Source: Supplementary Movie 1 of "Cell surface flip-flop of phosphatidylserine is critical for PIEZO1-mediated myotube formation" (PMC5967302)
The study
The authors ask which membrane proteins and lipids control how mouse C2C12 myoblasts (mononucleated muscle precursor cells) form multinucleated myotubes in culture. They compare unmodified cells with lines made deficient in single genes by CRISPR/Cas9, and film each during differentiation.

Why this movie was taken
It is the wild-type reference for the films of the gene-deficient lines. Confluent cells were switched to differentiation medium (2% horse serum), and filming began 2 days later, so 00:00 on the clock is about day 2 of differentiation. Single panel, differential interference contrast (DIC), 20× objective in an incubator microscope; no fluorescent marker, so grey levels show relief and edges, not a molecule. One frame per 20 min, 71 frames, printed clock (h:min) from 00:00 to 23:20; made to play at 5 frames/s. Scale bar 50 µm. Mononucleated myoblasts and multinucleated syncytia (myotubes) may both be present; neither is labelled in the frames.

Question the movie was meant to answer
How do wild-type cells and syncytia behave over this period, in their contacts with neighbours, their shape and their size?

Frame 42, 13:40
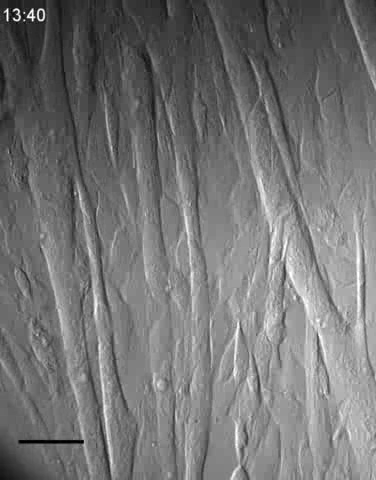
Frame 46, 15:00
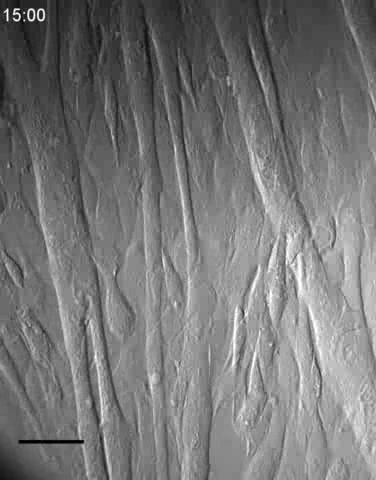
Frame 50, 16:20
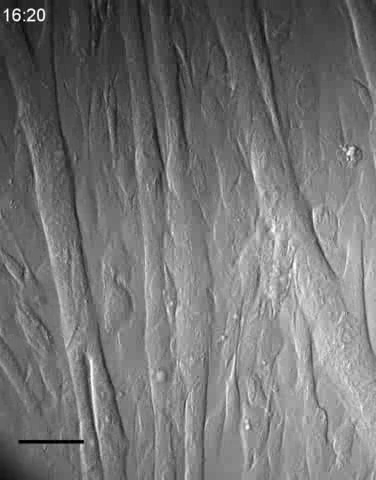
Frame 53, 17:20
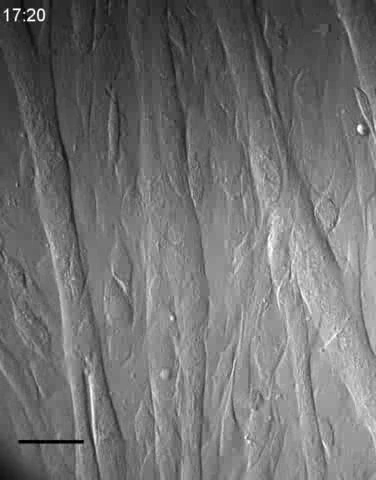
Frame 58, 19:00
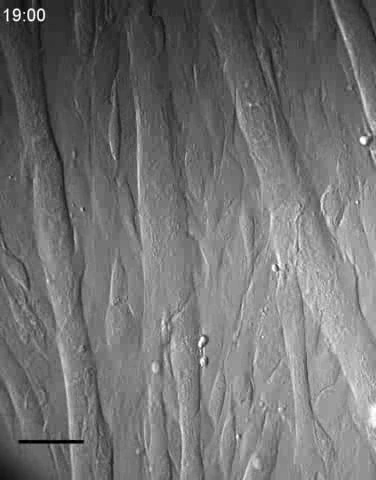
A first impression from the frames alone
Side-to-side boundary loss goes in a stop-and-go sequence: fast, nearly stalled, then fast again. Seen: the tubes lay side by side for hours. About 70 µm of boundary vanished at 14:20-14:40. The fork then advanced only about 30 µm by 16:20 and about 10 µm by 17:20, while the remaining cleft stayed open as a steep slit. The last 80 µm or more closed by 18:00, leaving a faint seam until about 19:00. Inference: if this is fusion, starting the merger and spreading it are separate steps, and spreading can stall, perhaps at adhesions, an actin-rich cortex or a pocket of trapped matrix. An alternative for the first step is that the slender tube's upper tip withdrew fast: a small crumpled body sits near the fork at 14:40-15:00, as a retracted tip might look.

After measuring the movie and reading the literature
One muscle-tube merger paused, then resumed
In one of three pairs of neighbouring mouse muscle tubes examined in one film, the visible line between the tubes vanished in a burst, nearly stopped for over an hour, then vanished along the rest; whether the membranes truly fused was not tested.

First, what cannot be shown. The film is unlabelled DIC, so loss of a line between two tubes is not proof of fused membranes. Dye mixing, a membrane marker or a cross-section would be needed, and none can be run here.

What is seen is an uneven loss of the boundary in one pair. In the left pair the fork crept about 42 µm between 11:20 and 14:00 (by eye). It then crossed about 85 µm within about 40-60 min, slowed to 43 µm over the next hour or more, and gained only about 14 µm until about 17:10. The remaining slit was then lost over about 40-60 min. A steady speed fits poorly, with residuals up to 55-91 µm. Frames and field are stable. The reader's pattern is therefore right, with corrections: the top had joined or lost its outline by 11:20, and the slit had thinned from its lower end by about 15:40. One of three thresholds breaks the order in the final part.

It is not general. The middle pair lost at least about 126 µm of cleft in about two frame intervals, then halted from y 340 down until the end, without a clear restart; seam contrast at the halt even rose again. The right pair closed gradually. So bursts appear in 2 of 3 pairs, and burst-stall-restart in 1 of 3. None of three mutant films shows it clearly, although one has a slow fork, by eye.

Fusion, or gap closure between arms already joined, is the best reading. The outer outline stayed when the inner line vanished and shrank over about 80 min, and the authors outline the pair as separate, then joined at the top, then single. Against it, the final width is close to the left tube alone, the tube above did not clearly widen, and an oblique line at 15:20-16:00 looks like a tapered tip. Withdrawal or overlap remains possible. The cause of the stall is untested.

The paper draws this merger in Supplementary Fig. 1g but gives no speed in the passages read; Fig. 1 has no time course. Separate opening and widening stages are already described for worm and yeast (PMC2646142), and pore widening for myoblast-to-myotube fusion (PMC8693863). What is left as new is one measured uneven merger between myotubes.

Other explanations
1. Withdrawal of the slender tube's upper tip, no fusion (about 17%). For: one-way fork, crumpled body at the fork 14:20-15:00, oblique wedge at 15:20-16:00, final width near the left tube alone; slender width at y 382 rose from 12 to 19 px between frames 46 and 48. Against: the width shrank over 80 min and not in one step; at y 382 the slender tube did not swell during the jump itself (15, 15, 13, 12 px, frames 43-46).
2. Overlap or tight pressing with membranes intact (about 14%). For: DIC shows no membrane; seam contrast returned at the halt in the middle pair. Against: no full boundary returned in the left pair over the last 4 h.
3. One branched syncytium since 11:20, later steps being gap closure. Counted within the best explanation; fits the authors' drawing; cannot be separated from new fusion here.
4. Sampling, contrast or compression artefact (about 4%). For: threshold dependence and the failed order at 40%. Against: stable frames, stall and both fast steps present at the 50% and 60% thresholds, abrupt loss in a second pair.

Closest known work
PMC2646142 (opened, passages; nearest on mechanism): states, citing others, that C. elegans epithelial fusion and yeast mating have two kinetic stages, fast pore formation and slower expansion. Same: starting and spreading are separate. Differs: other cells; no stall and restart over tens of µm described in the passages read. The primary worm papers were not opened.
PMC8693863 (opened, passages; nearest in muscle): myoblast-to-myotube fusion at single sites, with pores seen expanding. Differs: mononucleated partner, no long side boundary, no pauses in the passages read.
PMC5967302 (source, opened): the same merger outlined, no kinetics.
PMC4256407, PMC13594122, PMC7820291: title and abstract opening only; live imaging of fly myoblast fusion, mechanics biasing fusion sites, hemifusion to pore.
Left as new: one measured example of uneven spreading along a myotube pair, with a second pair that bursts then halts.

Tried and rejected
- Drift and repeated-frame artefact: not found.
- Steady speed for the left pair: poor fit, but this is a single event with 20 min frames, so no p value is given.
- Last-loss rule at 40% threshold: order breaks in the final part because a residual seam is counted. Rows below y 418 are not used as speed, because thinning began earlier.
- Cytoplasm inflow: no clear widening above the fork; not claimed.
- Middle pair: 190 µm in 40 min, from an earlier reading, was too generous; rows y 240-300 vary by threshold. Late contrast also rises to 54-68 at y 140, 200, 220 and 280; the kymographs show a single outlined tube there, so I suspect edge tracking slipped, but this was not resolved.
- Mutant movies: eye only, different geometry.
- Searches for lateral myotube fusion kinetics: no direct match.

